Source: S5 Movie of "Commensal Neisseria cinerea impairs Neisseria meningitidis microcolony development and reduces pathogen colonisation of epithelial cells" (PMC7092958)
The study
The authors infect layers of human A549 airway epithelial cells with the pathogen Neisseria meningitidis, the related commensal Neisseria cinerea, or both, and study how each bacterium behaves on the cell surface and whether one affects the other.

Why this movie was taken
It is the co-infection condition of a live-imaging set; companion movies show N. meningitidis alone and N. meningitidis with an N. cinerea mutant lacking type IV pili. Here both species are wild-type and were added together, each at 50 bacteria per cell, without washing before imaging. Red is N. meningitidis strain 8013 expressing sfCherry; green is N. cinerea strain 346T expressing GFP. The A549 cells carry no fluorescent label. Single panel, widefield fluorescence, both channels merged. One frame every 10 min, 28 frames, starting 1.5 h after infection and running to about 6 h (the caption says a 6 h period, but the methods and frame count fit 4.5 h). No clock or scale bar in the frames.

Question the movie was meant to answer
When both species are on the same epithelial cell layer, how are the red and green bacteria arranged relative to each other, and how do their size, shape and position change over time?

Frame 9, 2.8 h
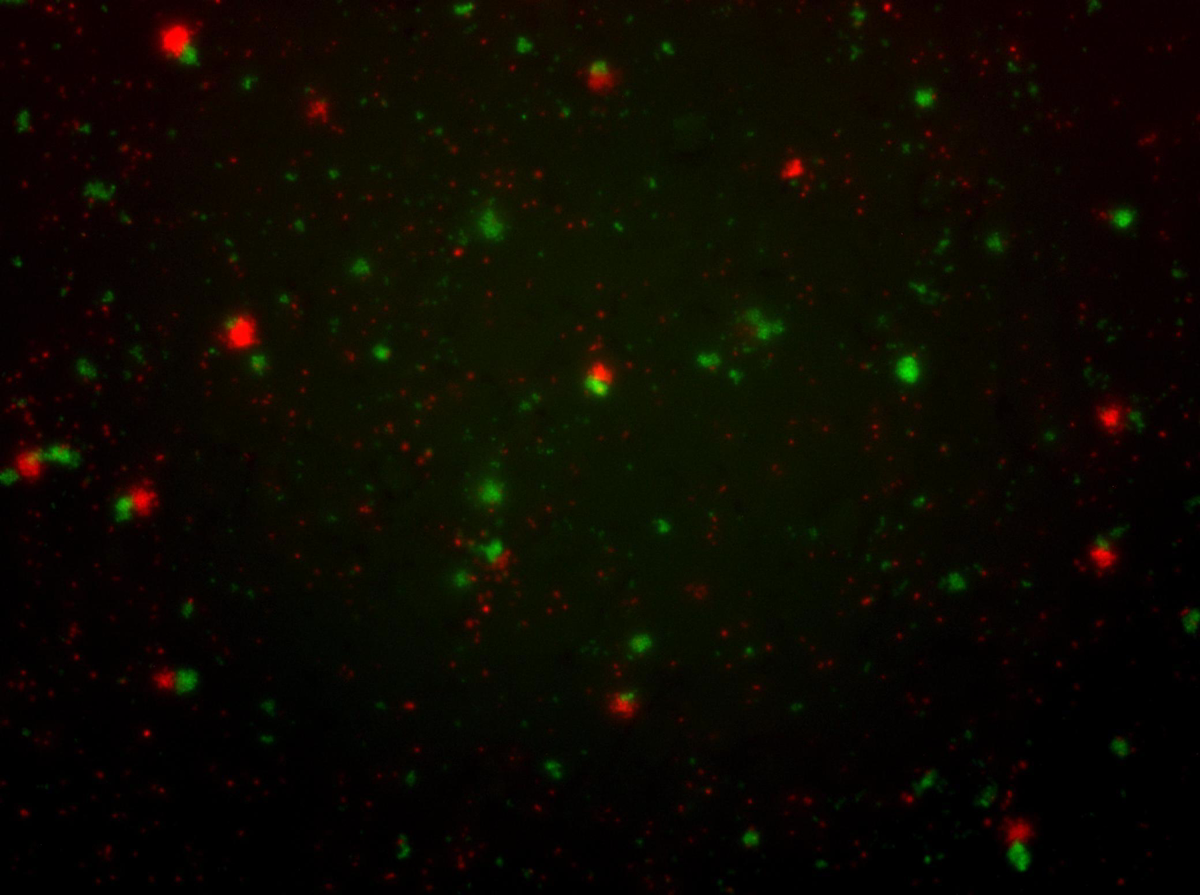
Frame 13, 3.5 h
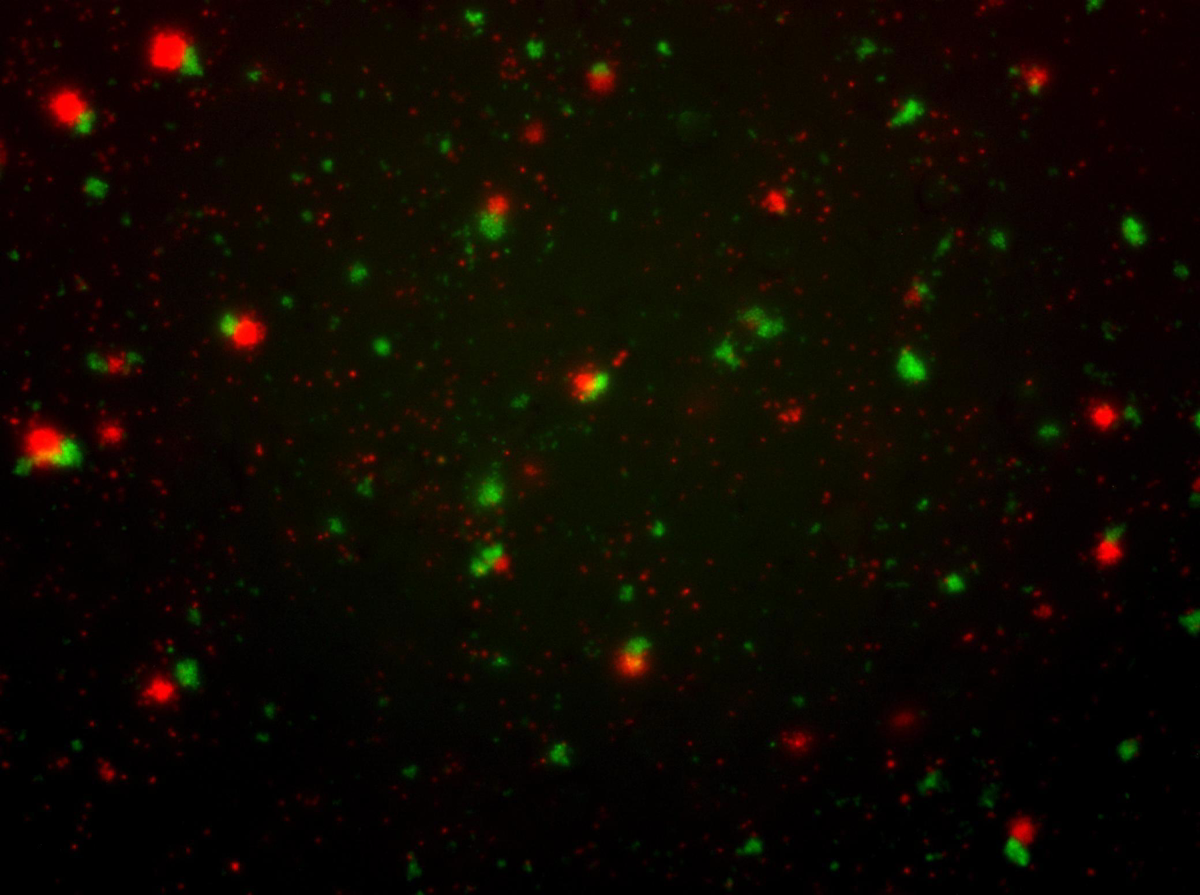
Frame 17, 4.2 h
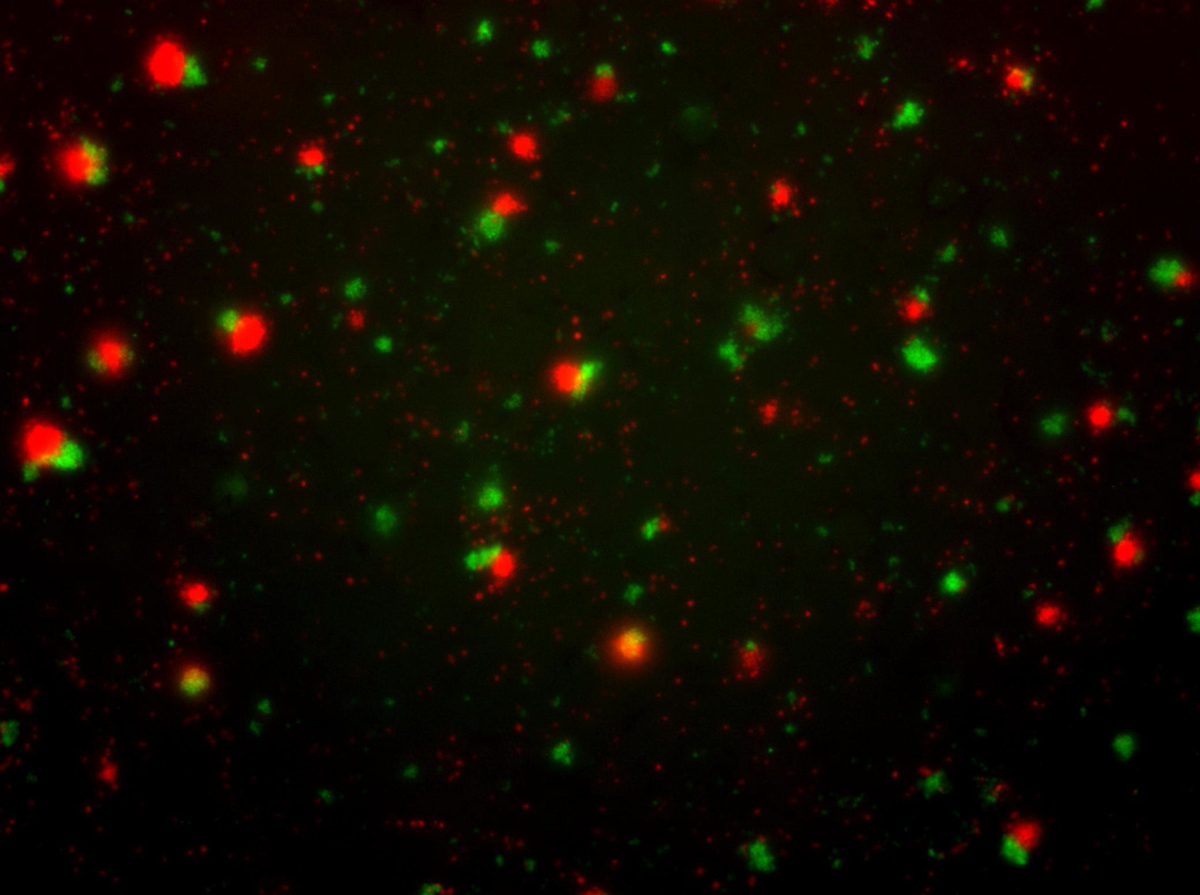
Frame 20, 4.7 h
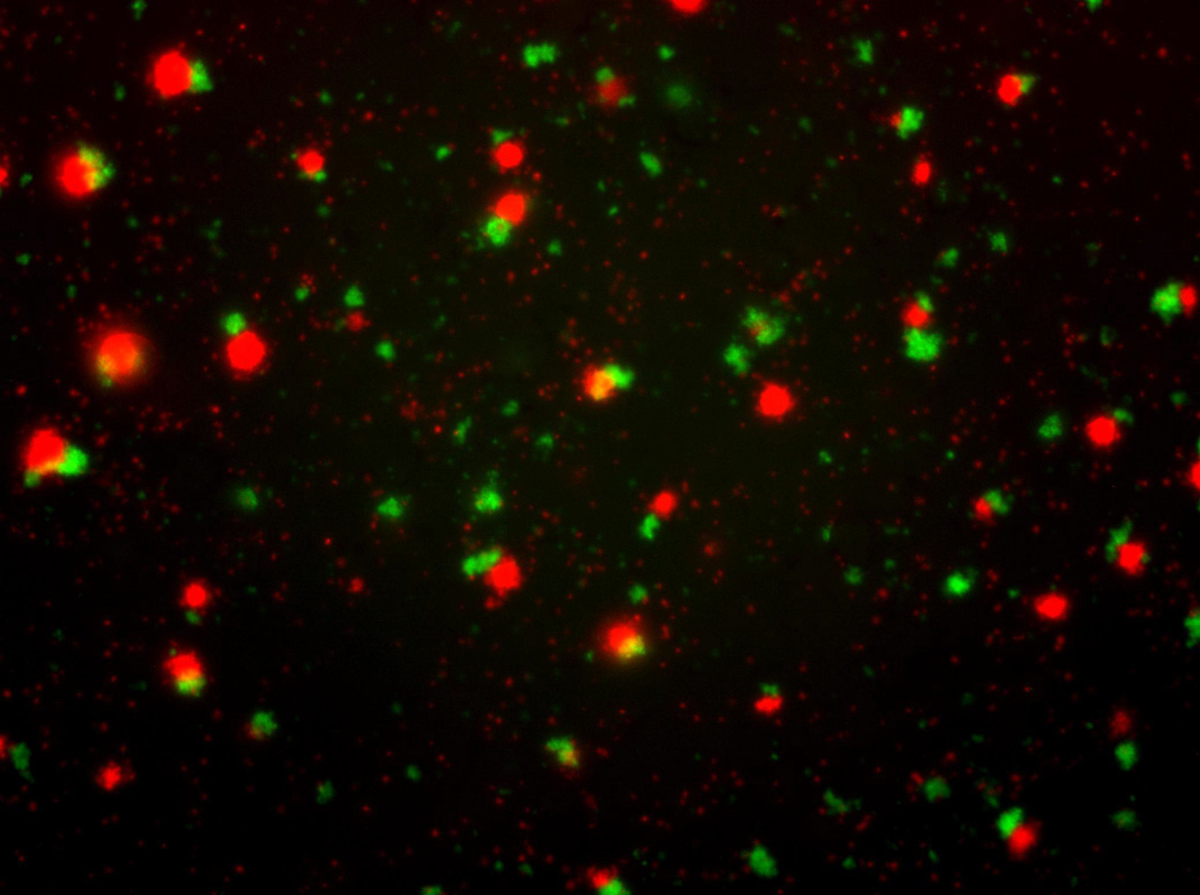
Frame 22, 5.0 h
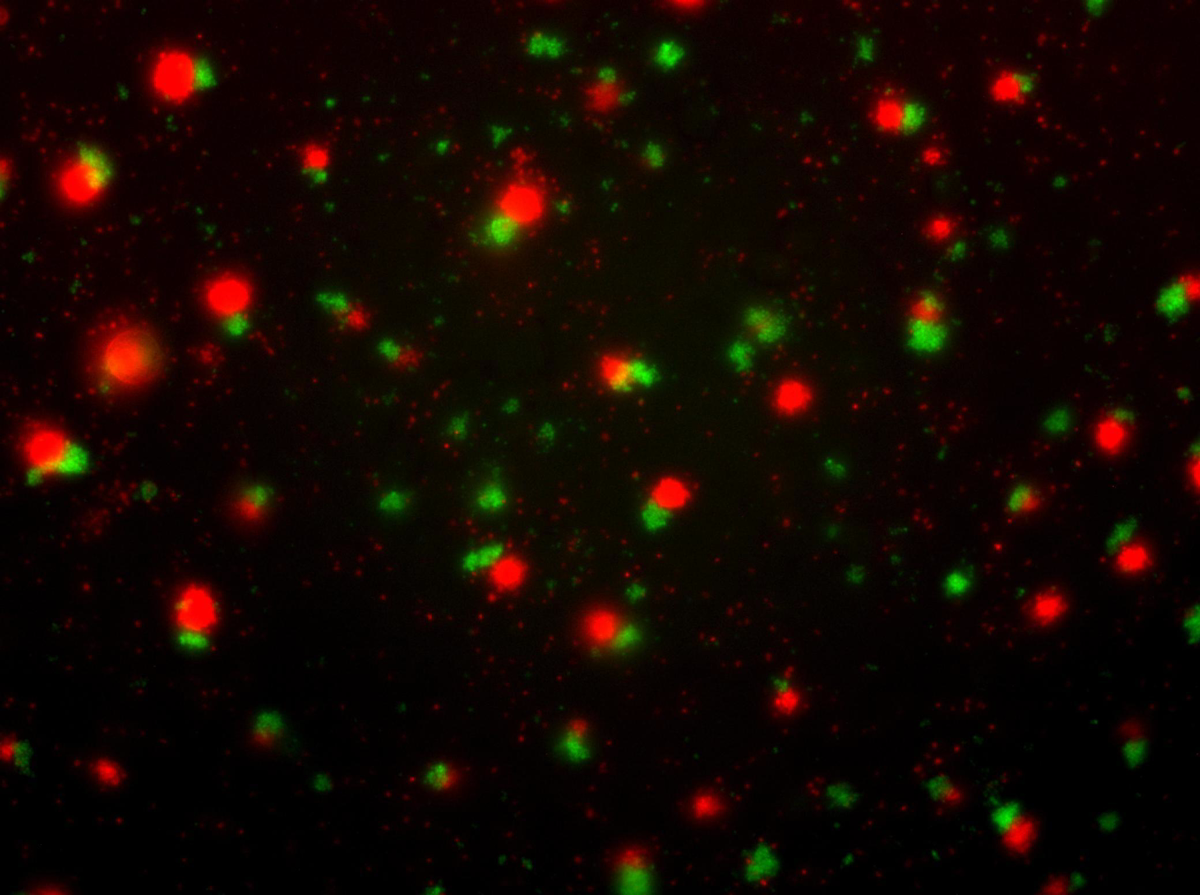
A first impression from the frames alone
A meningococcal cluster that stays put and does not grow while its neighbours enlarge many-fold. Frames: by 2.3 h this is one of the brighter meningococcal clusters touching N. cinerea. It keeps nearly the same position to 6.0 h but stays small and dim, while clusters that began no brighter become large and saturated. It also does not round up or join the fused mass below it. The notes never mention it. Inference: growth may be arrested here by contact-dependent killing or inhibition from N. cinerea, by local nutrient limits, or by uptake or trapping in the epithelium. Known: 346T can kill strain 8013 through its type VI secretion system, shown with attackers in large excess. The main alternative is that this spot lies out of focus, which would dim and blur it without any arrest.

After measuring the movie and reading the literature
One slow meningococcal cluster with no visible merger
One meningococcal cluster touching a harmless relative only doubled in 3.7 hours while its neighbours grew more, and the likeliest reason is that it had no sudden gains of the kind that mergers give, although its slow growth in between was also at the low end.

On this epithelial layer meningococci (red) gather into microcolonies that mostly become large and bright by 6 h, with N. cinerea (green) at their edges. One near the top edge stays dim. The first reader saw it correctly in outline, but 'does not grow' overstates it.

Its total red signal rose from 73k to 141k units from frame 6 to 28 and its area from 1029 to 2067 px, a doubling in 3.7 h with a plateau in the middle. It was the slowest of 15 followed clusters and of 22 in a second linking, and fell from 5th to 36th in size. It kept its place until the end, when a green colony attached and it shifted about 30 px. It is also softer than clusters of similar total signal, so defocus or loose packing may add to the dim look, but the total is low as well.

Is it arrested by N. cinerea? That cause is untested here: there is no viability marker, z-stack or secretion mutant, and clusters of meningococci alone move too far to serve as controls. What can be counted speaks against it. Fourteen of 21 other clusters touched N. cinerea from their first frame and grew faster. The paper found no direct antagonism at 1:1 without cells. With non-piliated N. cinerea, some clusters gain as slowly between jumps, though non-pilus contact remains there.

The more ordinary reading is that it had no sudden gains. Eighteen of 21 other clusters had at least one ten-minute jump above 1.5-fold; this one had none in 22 steps. A neighbour vanished at 12 of 35 jumps but only 9 of 310 other steps, as mergers would do. A second N. cinerea-capped cluster was slow for hours and enlarged just when a nearby pair disappeared.

This does not explain everything. With jumps removed the target (0.30 doublings/h) still ranks last, just below clusters at 0.32-0.40, and three other jump-free clusters grew at 0.70-1.06. Two thirds of jumps have no visible partner. Slow division, loss of bacteria or trapping may contribute. I put missed merging at about 55% and contact arrest at 8%.

The paper already reports that N. cinerea lowers meningococcal microcolony size and motility, proposing reduced fusion among the causes; a later paper describes a type VI secretion system in this strain, active on 8013 at about 100-fold excess. What is left is one slow individual within a distribution already described. I score it low.

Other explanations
Contact killing or arrest by N. cinerea: about 8%. FOR: contact from frame 5-6; lowest jump-free rate; T6SS of 346T lowers recovery of 8013 at about 100:1. AGAINST: 14 of 21 other chains were also in contact from the start and grew faster; signal doubled; Fig 7E finds no direct antagonism at 1:1 over 6 h without cells; 5 of 16 printed S6 chains have jump-free rates below 0.30 (0.16-0.28). S6 does not exclude non-pilus contact, since the mutant still lies against the red clusters.
Defocus as sole cause: about 7%. FOR: soft red, low peak. AGAINST: total signal is low too, and widening the aperture adds little (160k to 163k at frame 28). Defocus or loose packing may explain the dim look.
Uptake or trapping in the epithelium: about 10%. FOR: soft red beside sharp green, little motion. AGAINST: N. cinerea keeps attaching. No cell label or z-stack; untested.
Loose aggregate losing bacteria as it gains them, or locally slow division: about 20%. FOR: plateau, loose profile, last-ranked jump-free rate, nearby red spots. AGAINST: such spots are seen elsewhere too; loss not measured.

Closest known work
PMC7092958 (opened; source): same experiment; population reduction in size and motility, with reduced fusion proposed. Left over here: single-cluster growth curves and the jump count, in one movie.
PMC8263058 (opened, passages): 346T T6SS lowers recovery of 8013 at about 100:1 in 4 h; no epithelial microcolony shown arrested in the passages read.
PMC5383330 (opened, passages): synchronised lactate-induced dispersal; not one slow cluster.
PMC12312235 (opened, passages): L. crispatus co-aggregation disrupts meningococcal microcolonies; different partner.
PMC4625442, PMC4565587 (abstract openings only): pilus-driven sorting and clustering in gonococci.

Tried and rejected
First intensity script returned nothing; rewritten. Stage drift and saturation rejected as sources of the contrast. All-step bootstrap p = 0.57 reported but not relied on, since linking losses make the mean negative. Slow S4 clusters could not be followed. A check left only 5 unsaturated runs, too few to relate green amount to growth; contact frequency was counted instead (S6 output cut off after 16 full lines). My earlier claim that missed mergers explain it at 70% was lowered because 3 jump-free clusters grew normally.

